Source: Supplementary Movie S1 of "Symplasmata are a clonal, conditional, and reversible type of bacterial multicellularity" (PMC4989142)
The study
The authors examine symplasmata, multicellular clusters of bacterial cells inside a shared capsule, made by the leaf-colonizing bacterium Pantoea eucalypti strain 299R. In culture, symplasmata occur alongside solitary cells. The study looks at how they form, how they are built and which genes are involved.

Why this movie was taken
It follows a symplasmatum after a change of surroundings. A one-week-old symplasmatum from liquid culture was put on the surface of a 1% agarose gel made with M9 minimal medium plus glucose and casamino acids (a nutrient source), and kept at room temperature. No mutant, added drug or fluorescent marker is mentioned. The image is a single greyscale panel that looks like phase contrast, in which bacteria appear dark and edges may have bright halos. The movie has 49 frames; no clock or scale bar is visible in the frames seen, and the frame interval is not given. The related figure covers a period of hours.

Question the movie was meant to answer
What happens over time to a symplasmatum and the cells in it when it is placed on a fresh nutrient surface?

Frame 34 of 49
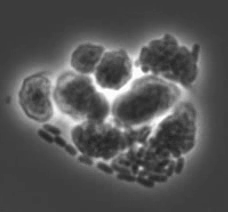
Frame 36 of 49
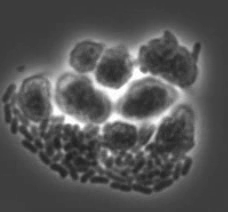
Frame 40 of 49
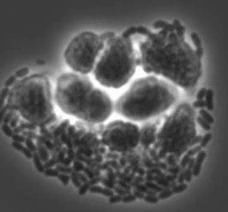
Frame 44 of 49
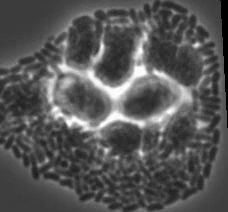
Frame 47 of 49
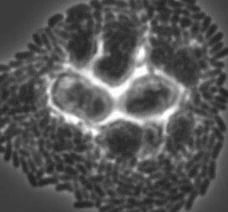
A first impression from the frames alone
Loss of cohesion passes from group to group, not in order of age. Frames: the lower group loosens by 34, the spilled cells by 36, the second lobe's upper group by 40-42, the tip mass by 44, and the mass released in frame 28 afterward. The upper group was outside since frame 4 yet loosens after the spilled cells of frame 24. Several groups loosen after mobile rods have reached them. Inference: dispersal may propagate, through a spreading liquid film, a diffusing signal or a matrix-degrading enzyme, rather than run on a timer in each group. Group size or local oxygen could also set the order. The upper group starts to fray without obvious contact with the main sheet.

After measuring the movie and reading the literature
Released bacterial clumps loosen at different times
In one bacterial cluster placed on fresh food, six released clumps loosened at different times; contact with loose cells was neither always needed nor quickly sufficient, but what sets the order is unknown.

The cause of the order cannot be tested here: there is one community, no perturbation and no second movie. What can be checked is the timing, and whether contact with loose cells is needed or enough.

A week-old pair of symplasmata on fresh agarose releases clumps around its two lobes. Of six clumps, three loosen abruptly: the lower group at frame 34, the spilled group at 36 and the tip mass at 44. Three others loosen gradually at their outer parts, around 40-46, and those times are by eye. So staggered loosening is real, with soft timing for half the clumps.

The statement that order ignores age is weak. The oldest clump goes first and the youngest last; one clump, the spilled group, mainly breaks the order. Loosening correlates 0.60 with age (not significant) and 0.94 with both size and distance from the first clump. Those two cannot be separated.

Propagation by contact is not supported, though not excluded. In its favour, four of six clumps had loose rods beside them before loosening. Against it, the lower clump starts the sheet, and the upper clump bulges at 33, before the sheet, and frays at 40 on the side away from it. The tip holds for eight frames of contact. A further round body keeps its outline for about ten frames beside loose rods, blurring at its lower edge only at 47-49. A slow enzyme or a diffusing cue could still fit.

Frame 36 needs re-reading: the right lobe loses about 29% of its area in the same interval, at the end facing the new round body. Ejection of that body is inferred; the transfer falls between frames.

My preferred reading, that growth makes each clump outgrow what holds it, is moderate at best. Clump area just before loosening ranges from about 815 to 2221 px, with no common threshold, and the round body reaches about 1000 px without clear loosening. Low texture is also ambiguous, because thick clumps score low. Clump thickness and wrapping are unseen.

The source paper reports rapid bursts and regrowth; its 8 h panel shows the loose sheet and remnant, and another figure shows a compact symplasmatum among single cells. Size-linked and cue-driven dispersal is known in P. aeruginosa. What remains is a small descriptive point: in this community, leaving the lobe and losing cohesion are separate in time.

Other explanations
(a) Contact or short-range enzyme. For: 4 of 6 groups have loose rods beside them first; distance 0.94. Against: lower and upper begin without the sheet; tip delay of 8 frames; round body about 10. A slow enzyme could explain the delays. About 12%.
(b) Diffusible signal, or local oxygen or nutrient change. For: all six loosen within about 12 frames; distance 0.94. Against: compact material beside the sheet. Not testable here: fresh masses might not respond. About 18%.
(c) Liquid film. For: a single-file arc of rods appears within one interval at frame 34. Against: no film is visible as such, and it does not explain the compact bodies. May shape the spread without setting the time. About 15%.
(d) Age timer. For: oldest first, youngest last, 0.60 (p 0.24). Against: the spill group loosens 12 frames after release, before the older upper, tip and notch groups. About 10%.

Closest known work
PMC4989142 (opened): nearest; same movie, reports release in rapid bursts and regrowth. Left over: staggered times of six groups, and compact bodies within the loose sheet. PMC10746223 (opened, passages): native P. aeruginosa dispersion; says self-made cues build up as microcolony volume increases, so size-linked dispersal is already known; differs in flow-cell biofilms that hollow from inside. PMC7768729 (opened, passages): V. cholerae biofilm dispersal by signalling, matrix digestion and motility; no group-to-group spread in the passages read. PMC4208374 (opened, passages): mechanical forces alone change the shape of E. coli microcolonies on agarose, from flat to bulk.

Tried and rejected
Global dark-threshold footprint: failed on early frames and inside groups. Size versus distance: cannot be separated at n = 6. A common size threshold: not found. Texture as a sole measure of cohesion: rejected because thick but fraying groups also score low. Frame 36 as pure loosening of the spill: rejected because the right lobe shrinks 29%. Lobe dips at 41 and 44 as ejections: rejected, both lobes dip together and recover by 42 and partly by 45.

